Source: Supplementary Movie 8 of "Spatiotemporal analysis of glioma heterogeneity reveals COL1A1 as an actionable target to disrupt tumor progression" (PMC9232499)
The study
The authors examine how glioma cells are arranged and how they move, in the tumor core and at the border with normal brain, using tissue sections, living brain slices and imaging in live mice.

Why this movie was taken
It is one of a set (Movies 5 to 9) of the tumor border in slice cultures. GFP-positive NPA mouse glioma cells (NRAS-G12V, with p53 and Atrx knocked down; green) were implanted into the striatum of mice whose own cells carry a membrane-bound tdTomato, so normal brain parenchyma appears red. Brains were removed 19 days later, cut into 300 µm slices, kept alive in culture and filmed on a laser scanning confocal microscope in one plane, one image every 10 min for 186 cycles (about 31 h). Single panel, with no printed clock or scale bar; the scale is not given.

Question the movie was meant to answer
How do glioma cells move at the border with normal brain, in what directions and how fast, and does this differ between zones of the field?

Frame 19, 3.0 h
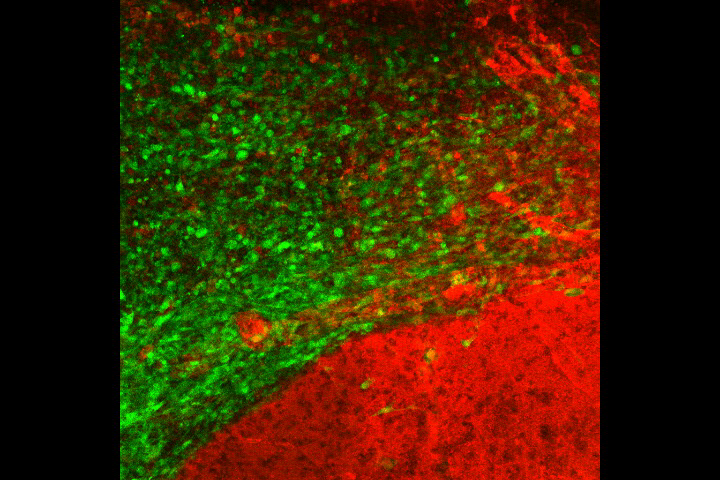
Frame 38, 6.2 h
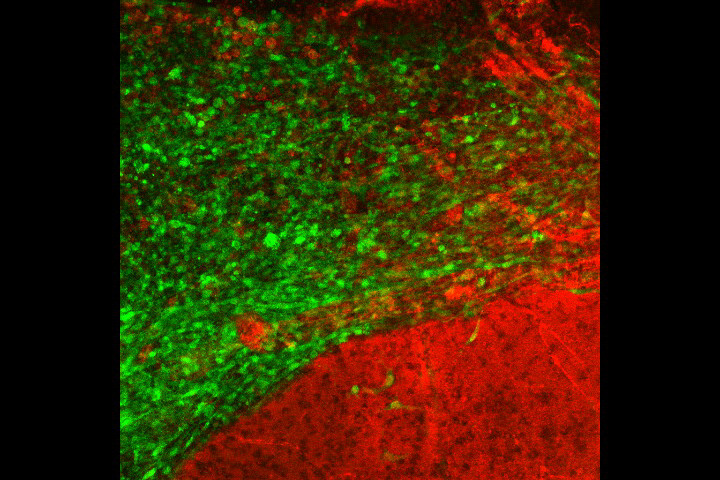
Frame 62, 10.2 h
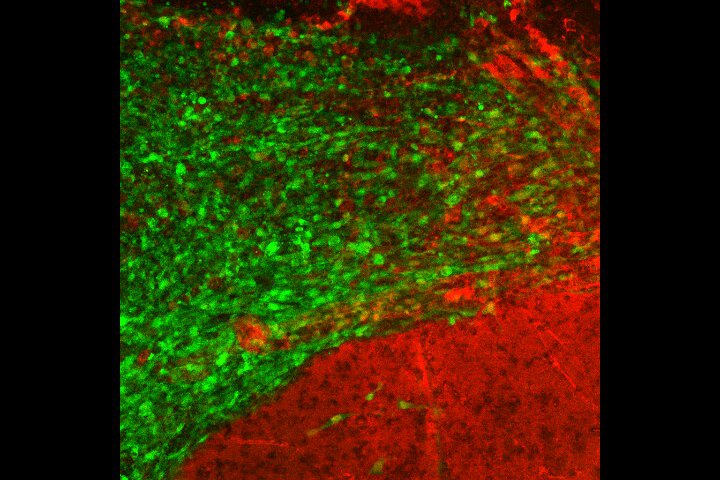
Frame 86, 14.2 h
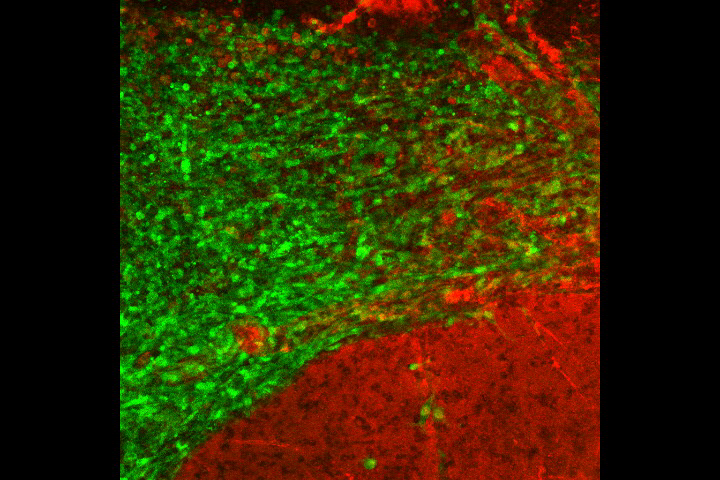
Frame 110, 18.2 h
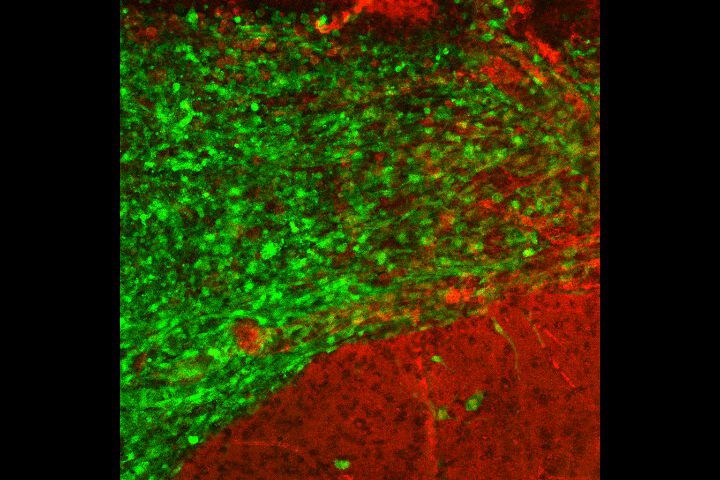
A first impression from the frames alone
One line across the grain is occupied again and again: a bipolar cell, then a beaded strand, then a pair of parallel strands. Seen: a thin bipolar GFP cell lies across the grain at about 3.0-3.5 h. A straight beaded GFP strand, with a bright body at its inner end, occupies nearly the same line from about 11.3 to 14.2 h. Two long parallel strands lie there at 22.0-22.2 h and are gone by about 24 h. Neighbouring cells keep a different orientation. Inference: a persistent hidden track, probably a small vessel or fibre that glioma cells repeatedly line or climb. The paired strands could be the two walls of a tube sheathed in glioma cells. A deep across-grain highway that is used intermittently would add a third mode of movement beside border streams and single invaders. Main alternative: the focal plane drifts in and out of one stable sheathed vessel.

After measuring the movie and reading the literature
Tumor cells repeatedly stand across one line
In one living slice of mouse brain tumor, glioma cells or strands were seen five times in a day standing sideways to their neighbours on nearly the same narrow line; whether something hidden there guides them was not tested.

The deciding tests, a z-stack with vessel or matrix labels and the same measurement in other slices, could not be run. What follows is one line in one movie.

Most glioma cells here lie and stream nearly horizontally. Five elements stand across that grain at x 180-193: a cell at frames 3-13, the reader's bipolar cell (19-26), another cell (42-50), the beaded strand (68-100, the strongest long across-grain object in the field) and the right column of the later pair (about 127-143). The reader's three structures are real. The left column of the pair is 13 px away, and the elements occupy partly different lengths of the line.

Is the column special? Its profile at frames 67-100 correlates 0.68 with the early and 0.705 with the late window; no shifted profile of 171 did as well, but one late shift reached 0.678. Event counts are weaker: 7 of 15 strong events fall there (p 0.0017), while four other settings give p 0.06-0.25. The late signal includes one long-lived cluster, so it is not a series of separate visits.

How do cells get there? One cell was followed arriving along the grain, turning, moving up and joining a cluster. One element, cell or process, swung upright into the strand. That is two cases. Against gradual assembly, the strand's middle segments brightened nearly together at frames 67-71, though they were lost at different times. The pair's columns also brighten over similar frames. No field-wide focus jump was found, only a mild dip at about frames 74-76. A local depth shift is therefore still possible.

My preferred reading, at about even odds, is a fixed guide that cells turn onto. Cause and identity are untested. No red peak lies on the line, whereas other vessels are visible; a red step beside it is unexplained. A dim vessel, fibre or cleft, or simply a cluster sending out processes, would all fit. A tube with two glioma walls is not supported.

Movie 7 shows one similar cord by eye, possibly at the same border. Other movies were not measured. The source's figure for this movie, S25, treats the tumor as one stream; several other supplementary figures were not viewed. The nearest paper opened shows glioma cells in slices following labelled vessels. What remains new is only the intermittent use of one unlabelled line across the grain, a new case of a known kind.

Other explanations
Local focal or depth shift revealing a stable sheathed structure, about 20%. For: one plane; middle strand segments rise within about 40 min; the pair's columns brighten and fade over similar frames; mild fall in surround green correlation at about frames 74-76 (0.605-0.615, mean 0.686, SD 0.074). Against: that fall follows strand onset; no field-wide jump at frames 124-140; one cell visibly turns in; strand segments are lost at different times.
Long-lived cell cluster that repeatedly sends out processes, no guide, about 22%. For: bodies at (187,115) and y about 165 persist for hours; the right column grows from the first. Against: the bipolar cell and the cell at y 60 used the column before the strand.
Chance plus choosing the most striking line, about 8%. For: 96 short across-grain events in the field; 4 of 5 event counts not below 0.05. Against: split-window test.
Glioma-walled tube (vascular mimicry): under 5%, counted within the guide hypothesis. For: darker gap about 10 px wide. Against: no lumen or flow shown; the right wall is a cluster with processes.

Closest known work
Nearest opened: PMC6818150 (selected passages): U251 cells in mouse brain slices preferentially migrate along labelled vasculature. Same: glioma cells in slices following a linear structure. Differs: labelled vessels, no dense aligned mass. What is left as new is only intermittent use of one unlabelled line across the grain, seen in one movie.
PMC9232499 (source, selected passages): streams in the perivascular niche at the border; this line is not described in what was read.
PMC6503361 (selected passages): glioma stem cells follow axon bundles and are found perivascularly; reuse of one line not seen in the passages read.
PMC10776844 and PMC5602046 (not opened, openings): migration along vessels and other cues. Vascular-mimicry papers (not opened): tumor-built tubes. One query on re-used routes returned no matching glioma paper.

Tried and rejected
Bright red vessel in plane: no red peak, though a red step exists beside the line. Seam, repeated frames or sudden drift: not found. Field-wide focus jump: not found, with a mild correlation dip at about frames 74-76. Matching Movie 7 to Movie 8 failed. Event counting was significant in 1 of 5 settings. Not run: 2-D registered recurrence test, full cell tracking, the same test in other movies, correction for selecting this line.

